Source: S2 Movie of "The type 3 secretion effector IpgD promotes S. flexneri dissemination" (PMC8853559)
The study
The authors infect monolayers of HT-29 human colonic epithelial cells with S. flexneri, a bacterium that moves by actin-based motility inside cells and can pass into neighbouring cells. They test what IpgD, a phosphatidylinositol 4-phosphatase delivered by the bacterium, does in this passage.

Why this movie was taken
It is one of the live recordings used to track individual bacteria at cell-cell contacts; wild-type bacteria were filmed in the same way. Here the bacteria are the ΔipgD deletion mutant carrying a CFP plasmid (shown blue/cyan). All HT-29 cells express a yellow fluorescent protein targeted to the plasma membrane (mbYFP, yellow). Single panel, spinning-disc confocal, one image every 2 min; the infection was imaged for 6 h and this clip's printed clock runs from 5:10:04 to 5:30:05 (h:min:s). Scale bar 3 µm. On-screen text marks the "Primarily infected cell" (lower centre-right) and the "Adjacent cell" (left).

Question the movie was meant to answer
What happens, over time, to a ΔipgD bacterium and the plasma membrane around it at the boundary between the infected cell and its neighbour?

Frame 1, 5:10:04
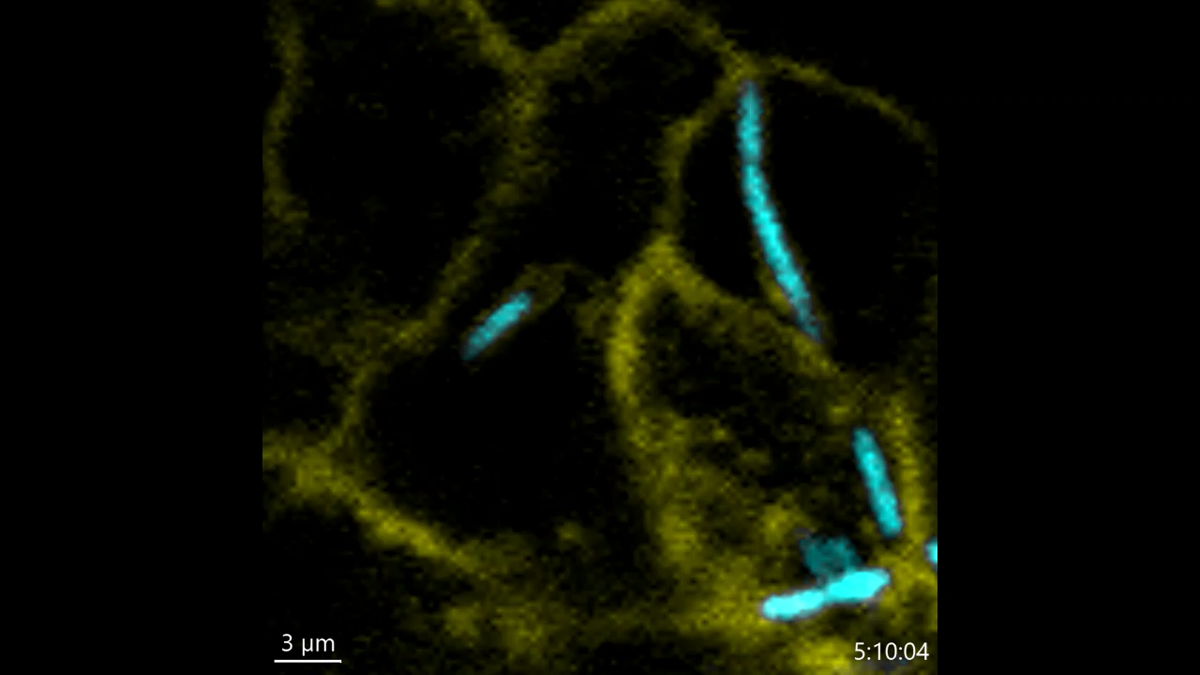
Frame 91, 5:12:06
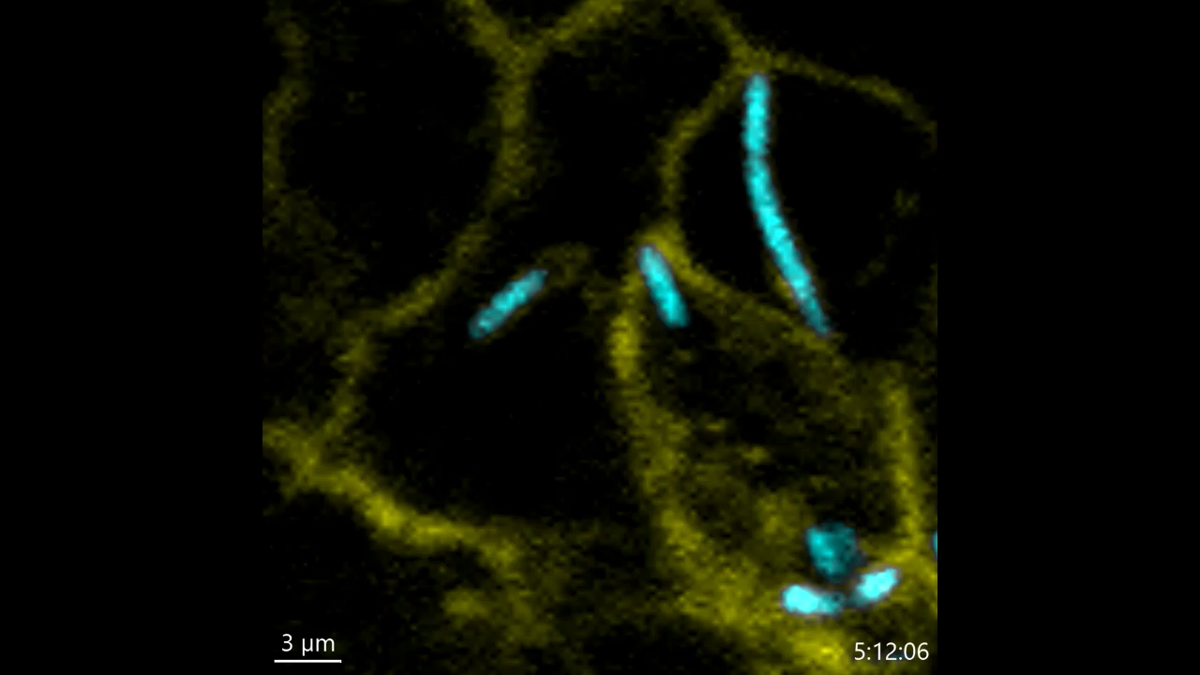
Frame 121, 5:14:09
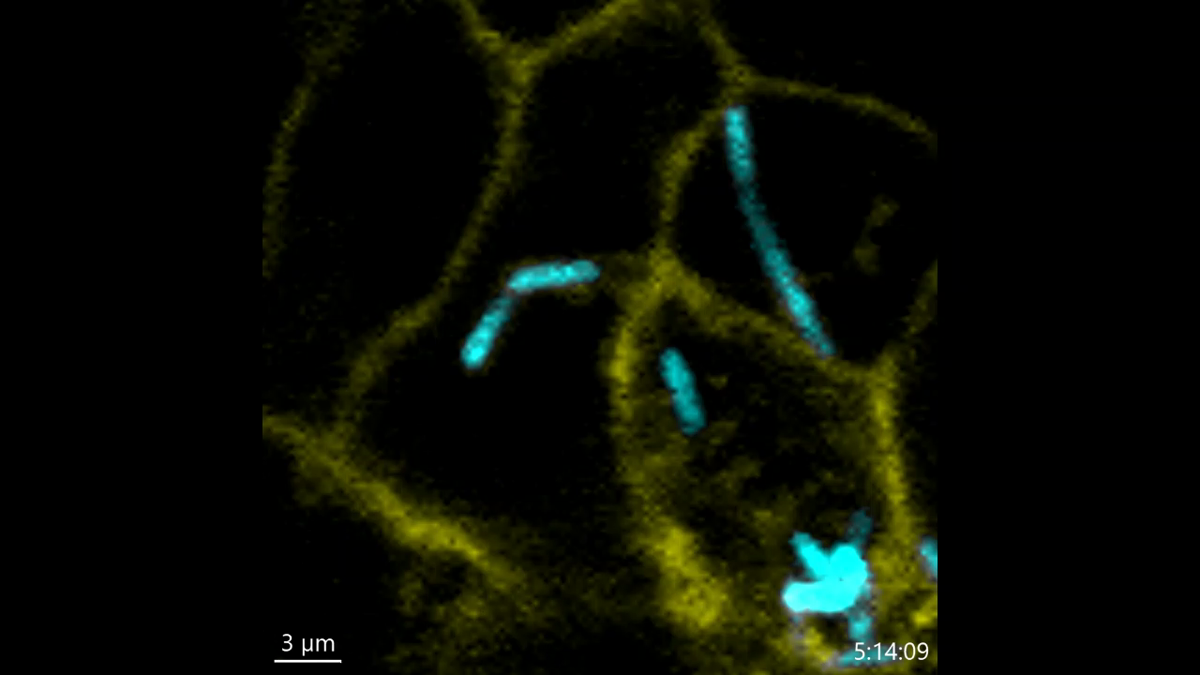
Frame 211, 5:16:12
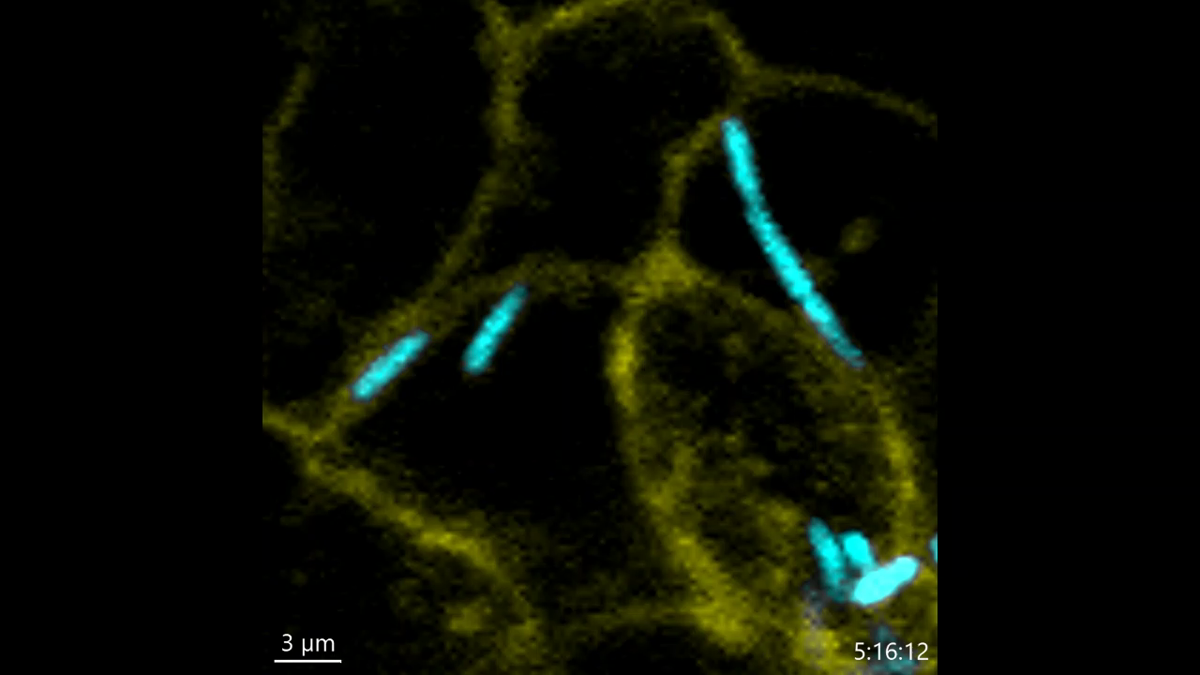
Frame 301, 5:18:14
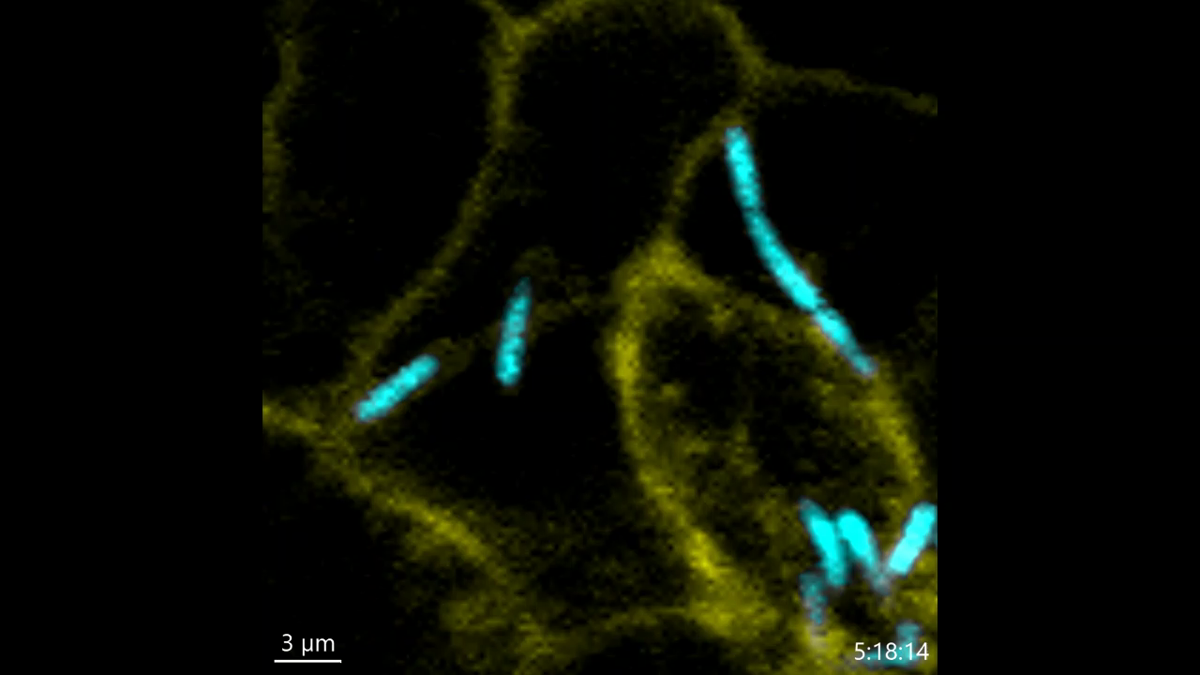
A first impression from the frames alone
A ΔipgD bacterium that began in a clear membrane sleeve loses most of its mbYFP edge without regaining motility. Seen in frames: at 5:10 both flanks carry mbYFP, and the sleeve extends beyond the near pole. The edge is weak by 5:24 although the rod's CFP is bright, and at 5:30 it is near background. The rod never joins the retraction. Established knowledge: after vacuole lysis, cytosolic Shigella can resume IcsA-driven movement. Inference: a mutant bacterium may have completed spread and be uncoating, so IpgD would be helpful rather than essential. If it has escaped, its continued immobility is the odd part. Motility restart may be delayed, or membrane may persist above and below the section. Focus drift contributes at 5:30.

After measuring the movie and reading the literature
Membrane around a stalled mutant bacterium dims
In one movie, the host membrane around one stationary IpgD-lacking Shigella inside a neighbouring cell dims about three-fold in 20 minutes, but a faint edge and a trail of membrane pointing back to the donor cell remain, so the bacterium has not been shown to have got out.

Shigella enters a neighbouring cell wrapped in membrane: a protrusion, then a vacuole-like protrusion on a tether, then a free double-membrane vacuole from which it escapes. The question is whether one delta-ipgD bacterium, already in the neighbour at the start, is breaking out while immobile. The tests that would decide it (z-stack, breach marker, actin reporter, later images) are absent from the files, so the cause of the fade stays untested.

Seen, in 1 of 1 rod over 11 images: the mbYFP edge falls from 34-38 to 10-12 grey levels by 5:28, or from 0.77 to about 0.2-0.3 of the nearby border. Borders are steady until 5:28; the last drop at 5:30 is matched by border dimming. CFP and edge dip together at 5:20-5:22, showing a move out of plane, but at 5:24-5:28 CFP is bright and the edge stays low, so focus on the rod alone is not enough.

Escape is not shown. A faint far-pole cap remains. With other rods masked, membrane signal beyond the near pole exceeds that beyond the far pole in 8 of 8 measurable images, and this rodless sleeve dims along with the rod's edge. A continuous path to the donor is above null to 5:28 but not at 5:30. The rod makes no run, but turns about 50 degrees near one pole. I infer a still-wrapped compartment tilting or moving in z, perhaps thinning (about 60%).

Evidence against must be weighed. A wild-type rod (n = 1) also fades and re-brightens before escape, 90 to 47 to 84, and escape itself is a drop from 45 to 9 with a remnant left behind. But field-normalised, its edge falls only to 0.53-0.56 of start, and against its local border it barely fades until shortly before escape. The mutant falls to 0.22-0.39, deeper than that. Its late edge of 6-12 also overlaps the freed wild-type rod's 8-9. Escape under way therefore keeps about 20%, and real membrane dilution 15%.

The source already reports the proposed implication: 26% of mutants spread, and escape timing is normal (Fig 2D, S3 Fig). Vacuole times reach about 90 min, so 20 min of stillness is not odd. Fig 4 shows wrapped mutant protrusions but plots actin. The nearest paper, PMC8903249, requires mbYFP loss together with regained motility to call escape; this rod has neither in full. What is left as new is one intensity trace from one rod in a single displayed plane, ending before the outcome.

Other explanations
1. Escape or uncoating begun: about 20%. For: depth greater than wild-type fading, flank overlap with a freed rod, tether path lost at 5:30. Against: cap, near-pole sleeve, no shed remnant, no run; final drop matched by border dimming. Tests not possible here: galectin-3, actin, z-stack. 2. Real dilution of membrane, or loss of one of two membranes, while enclosed: about 15%. For: fall to about a third then a rough plateau; sleeve and edge fall together. Against: display is clipped to black, so ratios are not linear. 3. Bleaching, display or colour crosstalk alone: about 5%. Against: stable borders to 5:28, edge low while CFP is high.

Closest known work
Nearest: PMC8903249 (opened by passage), same mbYFP HT-29/CFP assay with an ipgB1 mutant: escape is scored by disappearance of mbYFP AND reacquired actin-based motility; vacuole-like protrusion means continuous lining plus tether. Left as new: only an intensity trace of one stalled delta-ipgD rod. PMC8853559 (source, opened): mutant spread and normal escape timing; this rod not described. PMC4236203 (opened by passage): z-stacks, free means no continuous lining, wild-type escape about 31 min. PMC12165337 (opened by passage): tethered vacuole-like protrusions and their resolution; no ipgD mutant in passages read. PMC10844605 (opened by passage): Shigella entrapped in broken entry vacuoles and delayed motility when dynein is reduced; closest to 'breached but immobile', but entry vacuoles with galectin-3.

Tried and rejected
Bleaching test by border-normalised trace (rejected to 5:28; explains 5:30). Border-normalised wild-type trace: came out against my first claim that wild type fades equally, so that claim is withdrawn. Free-rod control: one clean side only. Tether path: above null to 5:28, not at 5:30. Near-pole versus far-pole zones with other rods masked: near higher in 8 of 8. Whole-ring measures dropped because borders and neighbours enter. Tether not measurable at 5:14 (not run in masked test), 5:20 and 5:22 because rods touch. S3 unusable.

